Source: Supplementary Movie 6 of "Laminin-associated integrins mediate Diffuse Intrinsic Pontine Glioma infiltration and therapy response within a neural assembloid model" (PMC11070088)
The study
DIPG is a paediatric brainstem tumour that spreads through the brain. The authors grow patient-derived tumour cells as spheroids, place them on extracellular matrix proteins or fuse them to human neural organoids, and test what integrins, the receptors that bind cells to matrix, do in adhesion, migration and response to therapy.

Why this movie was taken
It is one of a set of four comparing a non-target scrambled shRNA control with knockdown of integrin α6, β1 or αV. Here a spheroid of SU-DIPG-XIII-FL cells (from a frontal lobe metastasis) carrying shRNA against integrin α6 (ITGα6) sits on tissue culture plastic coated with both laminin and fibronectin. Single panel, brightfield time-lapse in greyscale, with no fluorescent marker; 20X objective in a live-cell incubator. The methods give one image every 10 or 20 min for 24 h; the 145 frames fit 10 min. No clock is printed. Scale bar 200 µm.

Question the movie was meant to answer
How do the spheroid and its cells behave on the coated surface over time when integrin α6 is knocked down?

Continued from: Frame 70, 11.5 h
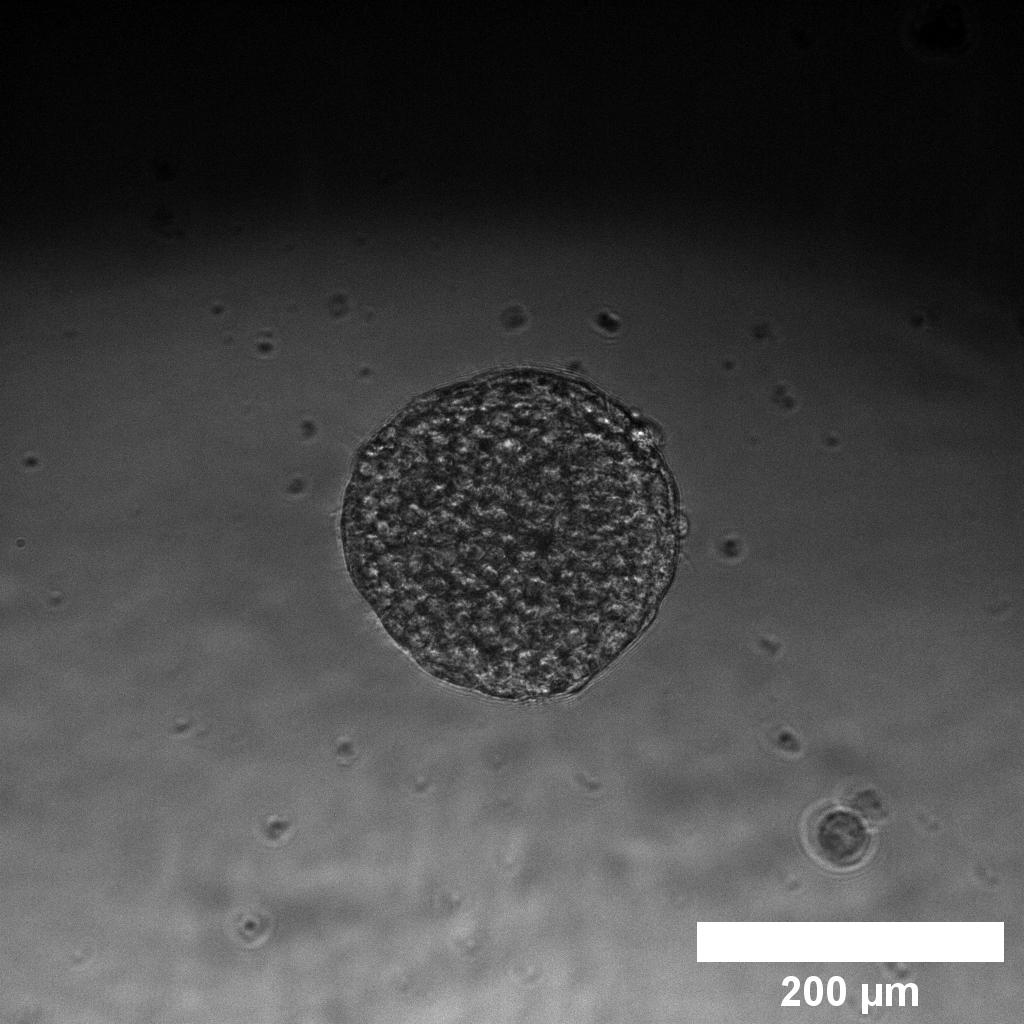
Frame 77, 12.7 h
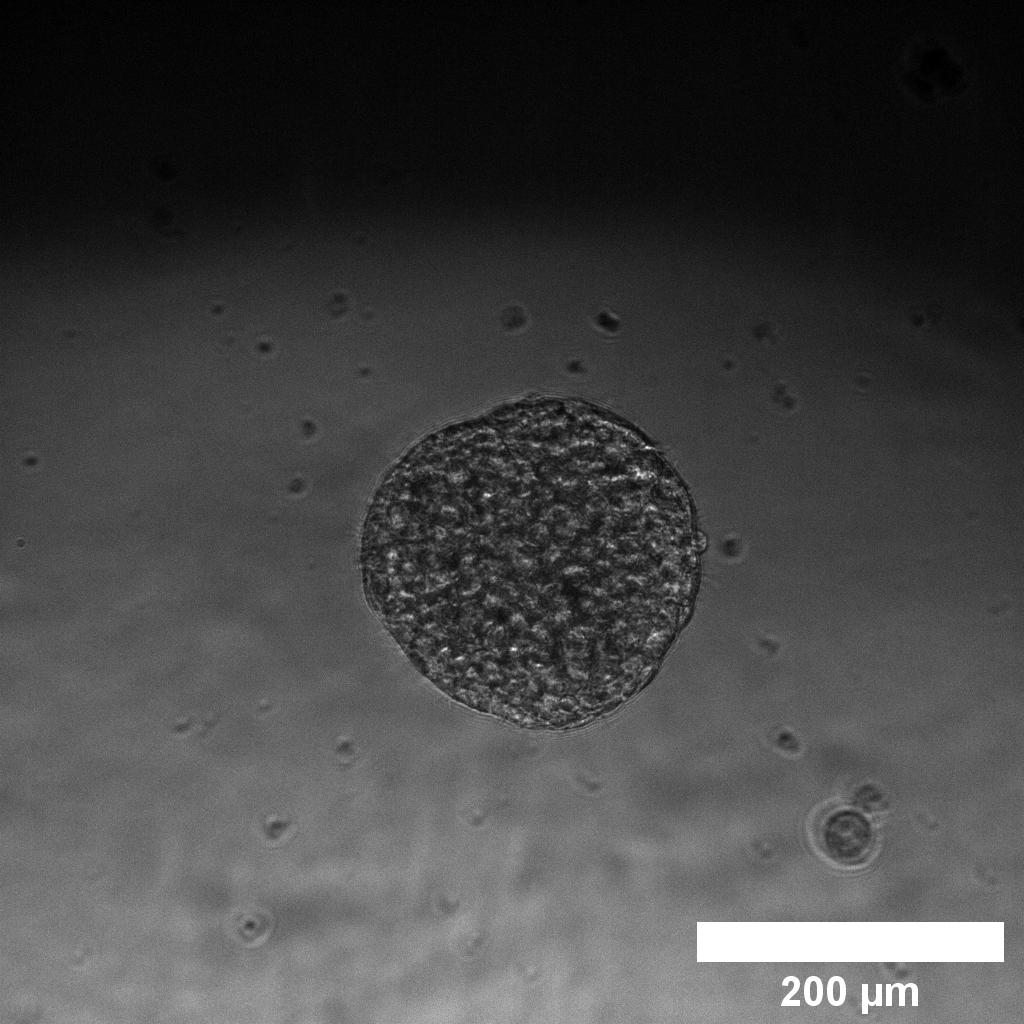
The spheroid's hold on the coating gives way or stretches again: after hours of gentle rocking, it travels about 23 µm in 70 minutes without returning. The part of this path toward the stationary body beside it is covered in the first half hour and then stalls, while movement at right angles to that continues steadily. Nearby fixed bodies stay put. Slow release or stretching of sparse basal contacts would fit, as would passive sliding. The free rounded cell swings out about 15 µm and back around 12.3 h without a matching spheroid excursion, so brief currents alone explain this steady creep poorly, though the spheroid's mass also damps them.

The large bulge disappears into the rim by 12 h while the second bump remains, and the surface relief changes, supporting an out-of-plane roll.

Hair-like processes become visible where the bulge had been, probably filopodia brought into profile or focus. None broadens into a lamella, and the diameter remains about 220 µm, so this is displacement of the whole aggregate, not invasion.

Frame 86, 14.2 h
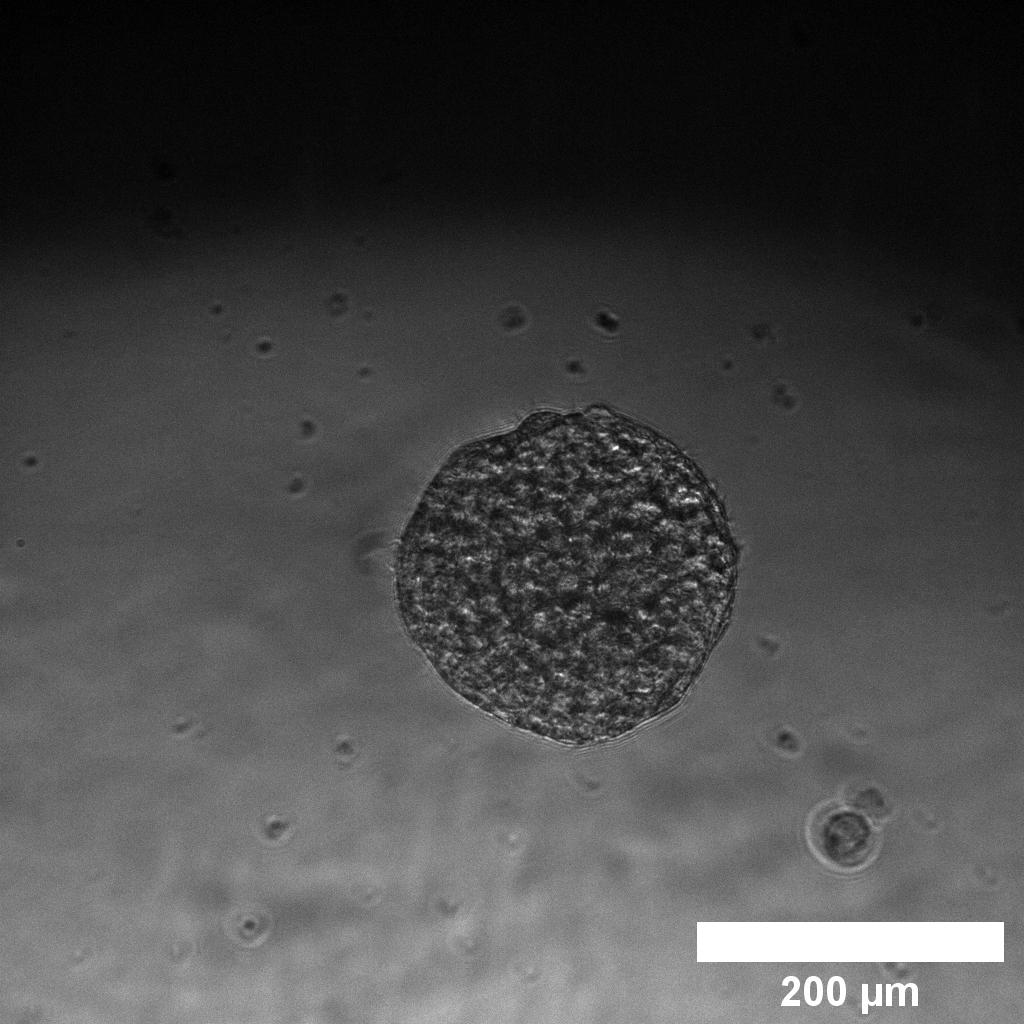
The spheroid's weak hold slips or stretches again, this time in an abrupt step. The aggregate ends about 25 µm from its 12.7 h position: it creeps slowly until 13.7 h, then jumps about 15 µm within 20 minutes, its rim reaching over the stationary body beside it. The free rounded cell swings the opposite way by about 10 µm during that step, so a single shared current explains it poorly. Release of a few basal contacts, perhaps under uneven cell pulling, would fit, though local flow or passive rolling remains possible.

A blurred object becomes exposed at the trailing margin from 13.7 h and stays roughly in place as the spheroid moves off. It may be debris or material left beneath the aggregate, but its origin is uncertain.

Low bumps rise along one part of the rim while a small bump near the stationary body fades, again suggesting a slight roll. Hair-like processes persist without forming a lamella, and the diameter remains about 220 µm, so the cells still have not spread or invaded.

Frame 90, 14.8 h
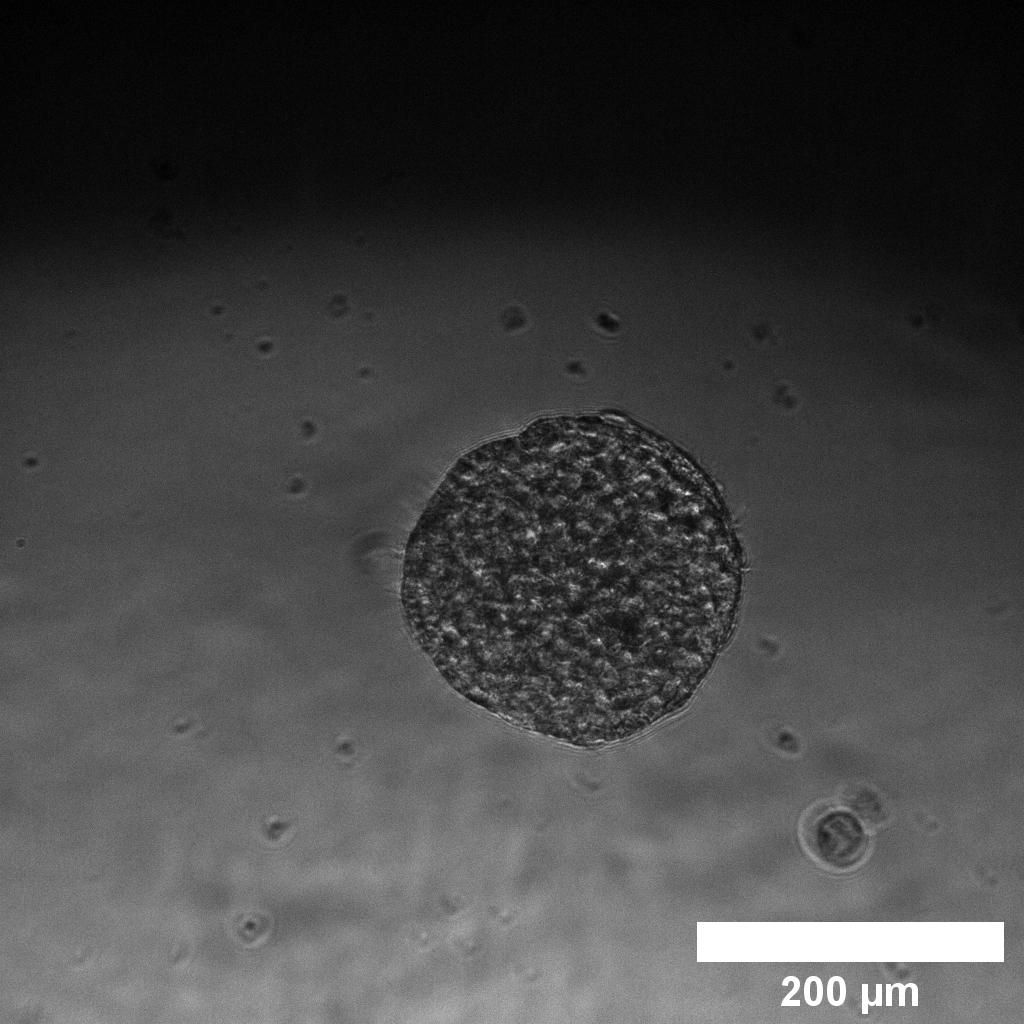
After its abrupt slip, the spheroid settles rather than recoiling: it moves only about 4-5 µm further in the same direction, nearly all by 14.5 h, then stalls within about 1 µm. It does not spring back as it did near 7 h, so this step fits release of a few contacts followed by renewed support better than elastic stretching. That support could be new basal adhesion or merely a resting position.

The low bumps along one stretch of rim flatten while the surface relief changes, consistent with another slight roll. Hair-like processes stand out more on two opposite flanks. Those on the trailing side point toward the blurred object left behind, so some may be retraction fibres, but their presence on the leading side too fits general filopodial probing, or simply a change of focus.

No lamella follows and the diameter remains about 220 µm. The free cell wobbles about 5 µm and stays round. Cohesion still prevails.

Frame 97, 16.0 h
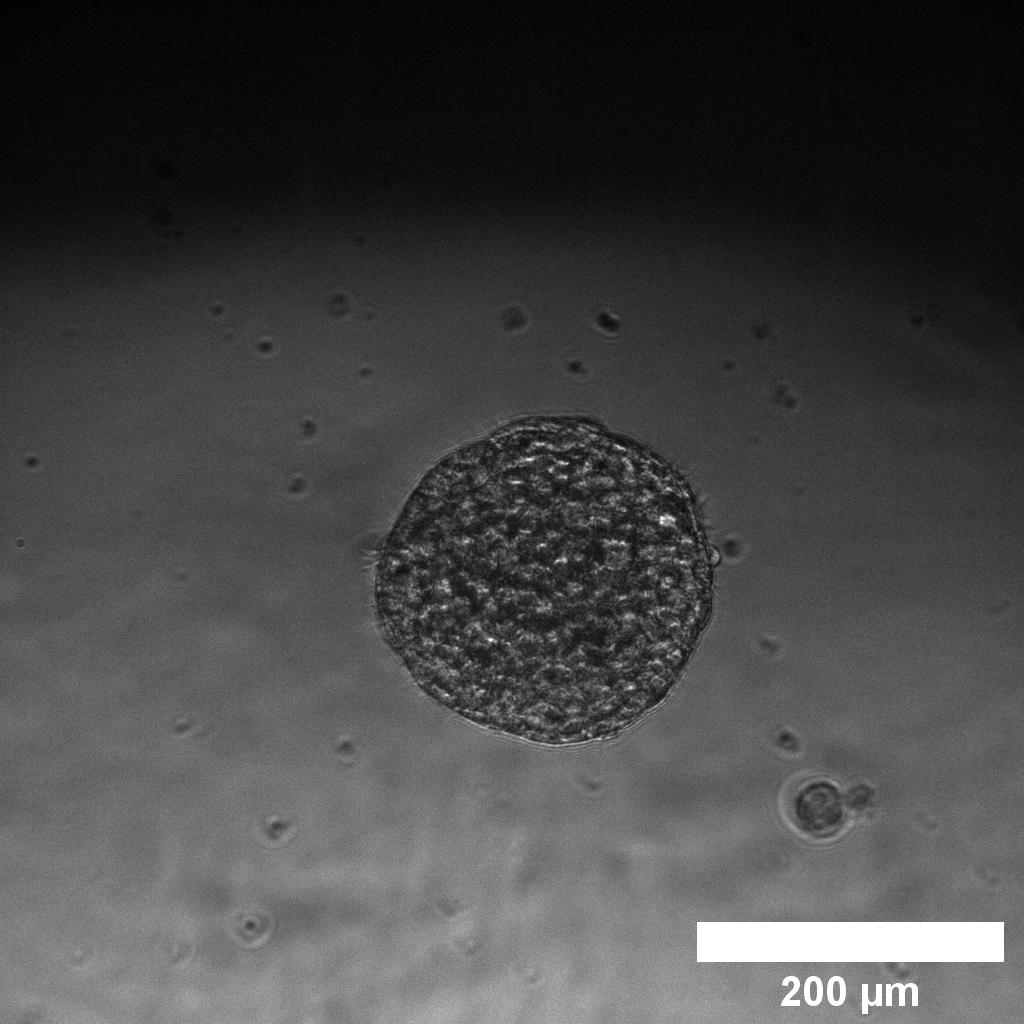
The spheroid retreats across the ground it gained in its earlier slip, so its resting place at 14.8 h was not a secure anchorage. It moves away from the stationary body, re-exposing it, in two bursts: nearly 10 µm by 15.0 h and about 10 µm between 15.3 and 15.7 h. A sideways excursion between them is largely undone, leaving a net shift of about 18 µm. This weakens my earlier preference for contact release followed by renewed support; slow recoil of surviving tethers, rolling or local flow could all produce it. Altered surface relief favours some rolling.

A small, clear, rounded bump about 8-10 µm across appears on the retreating rim at 15.2 h and travels with the spheroid. It is probably a bleb, or an existing bump rolled into profile.

Fine processes persist on opposite flanks without becoming lamellae, and the diameter stays near 220 µm. The free cell swings around its companion, mostly after 15.8 h, while the spheroid moves only a few micrometres. Neither spreads.

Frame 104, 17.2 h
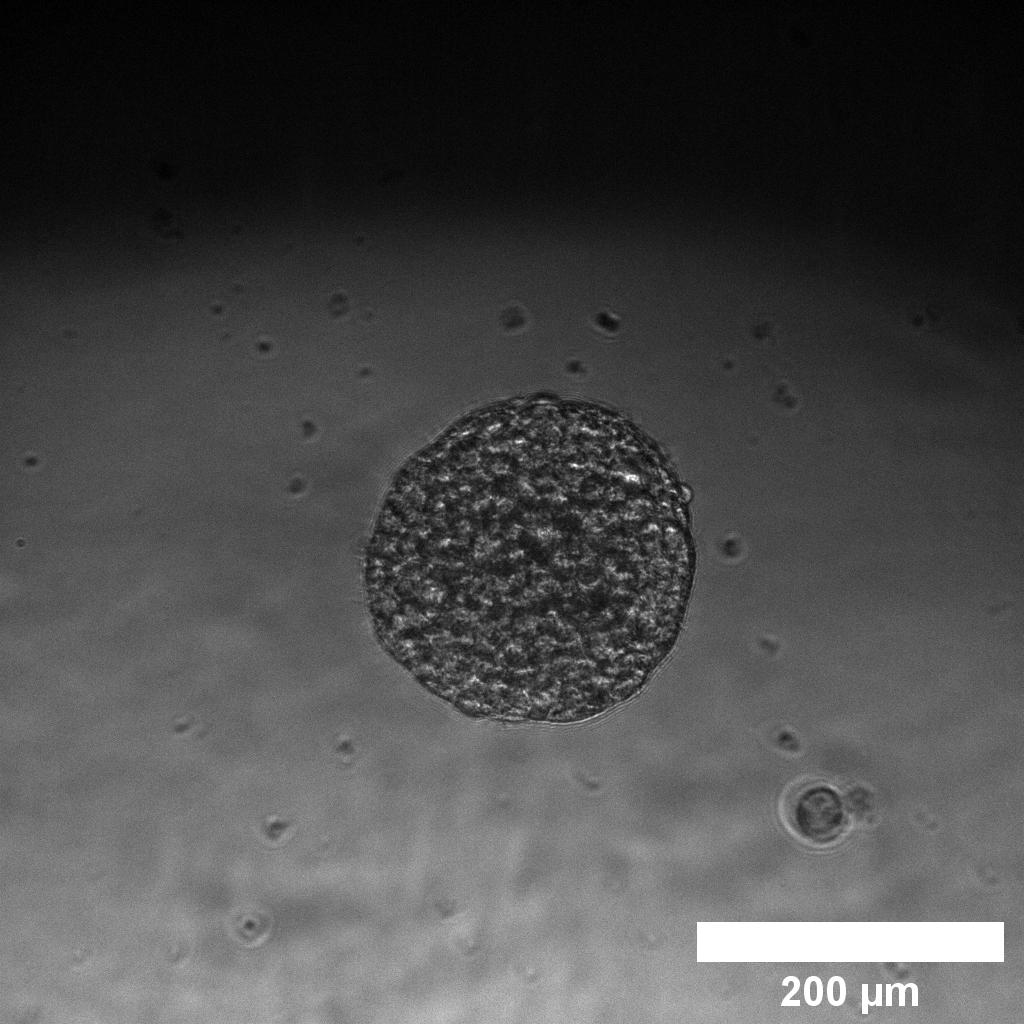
The spheroid keeps retreating across its earlier path and swivels as it goes, so its cells still have no hold that fixes its position. After a brief shift of 3-4 µm toward the stationary body, it moves back about 10 µm between 16.3 and 16.7 h, then creeps on for a net displacement of about 15 µm. It covers again the blurred object exposed in the 13.7 h slip. The small rim bump, a bright surface patch and a low bump elsewhere on the rim all turn 12-15° the same way, so pivoting in the plane dominates here. A few off-centre tethers could recoil like this, but gentle flow could also turn a loosely held ball.

The small rim bump has now lasted two hours; blebs usually retract within minutes, so a stable rounded cell or fragment is likelier than my earlier bleb reading.

Hair-like processes become less evident, perhaps through focus. No lamella forms, the diameter remains about 215 µm and the free cell stays round: still no invasion.

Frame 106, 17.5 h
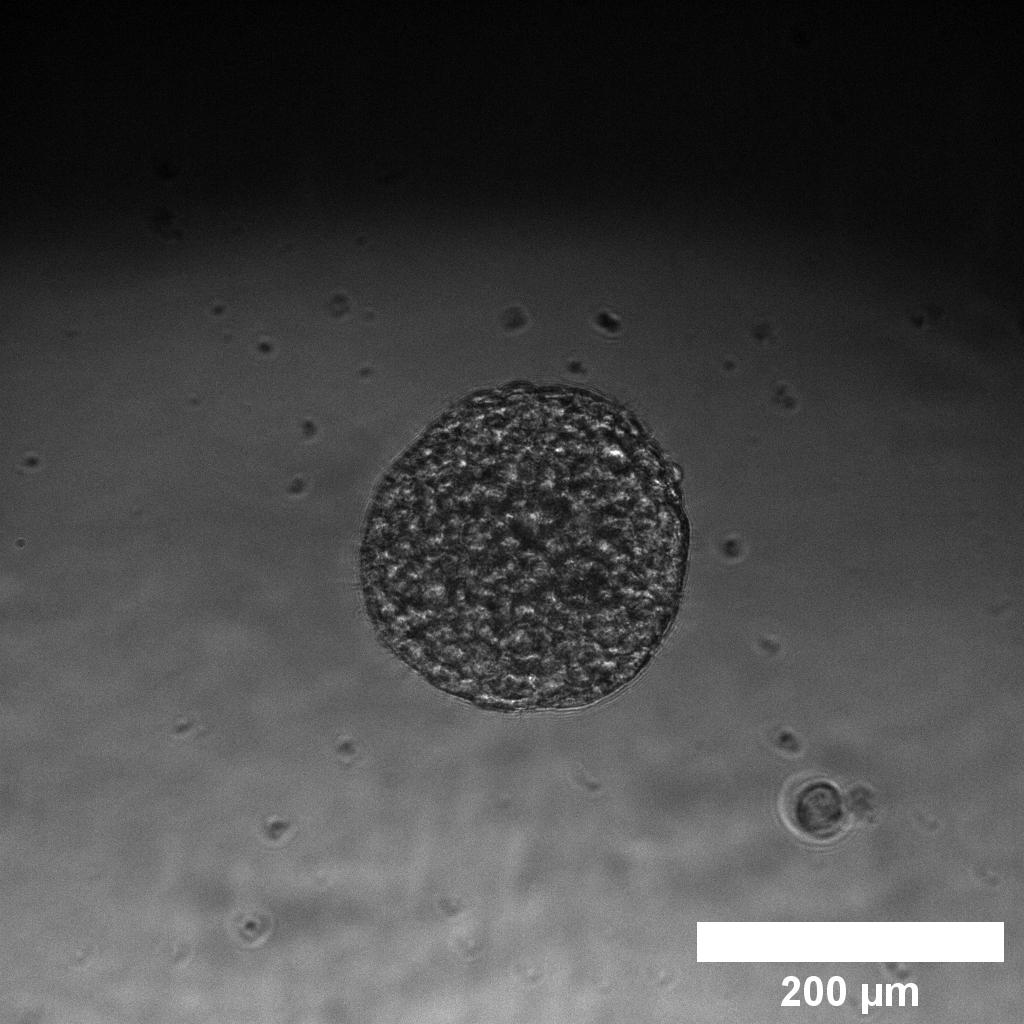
The spheroid keeps sliding and pivoting as one unit, so its basal cells still have no contacts that fix it in place. It travels about 9 µm in 20 minutes: at first mainly away from the stationary body, then 2 µm back toward it while the sideways movement continues. The rim bumps and bright surface patch all turn the same way, by roughly 3-7°, so a small in-plane pivot continues. The free rounded cell moves only 2-3 µm meanwhile, which makes a broad current less likely, though local flow remains possible. Slow recoil of a few off-centre tethers or uneven cell pulling would also fit.

The small rim bump persists but lies lower against the margin. Slight rolling could explain this, and its survival still favours an attached cell or fragment over a short-lived bleb.

Hair-like processes are visible on opposite flanks, probably filopodia, yet none becomes a lamella. The diameter stays near 215 µm: probing without spreading or invasion.

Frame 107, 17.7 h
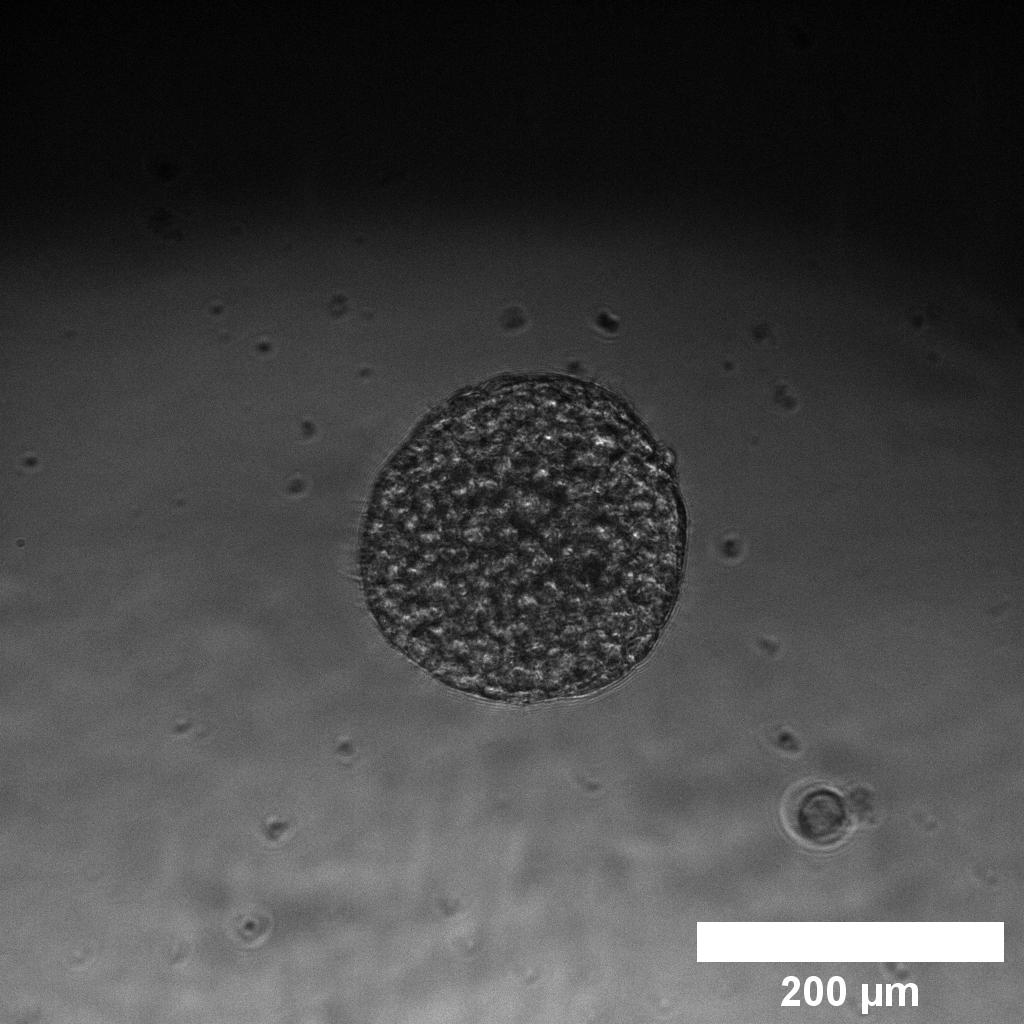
The spheroid keeps slipping and pivoting as a unit, so its basal cells still have not fixed it to the coating. In 10 minutes it moves about 6 µm, until its rim nearly meets a small fixed body just outside it, while neighbouring bodies stay put. The small rim bump and bright surface patch turn together by roughly 3-5°, so the aggregate also swivels slightly in the plane. The free rounded cell moves about 5 µm the opposite way beside its nearly stationary companion, which makes one shared current less likely. Uneven pulling on a few off-centre contacts would fit, though local flow or passive sliding remains possible.

Hair-like processes stand out more clearly on one flank, either as further filopodial probing or through a small change in focus. They do not broaden into a lamella, and the diameter stays near 215 µm, so the cells remain cohesive without measurable spreading.

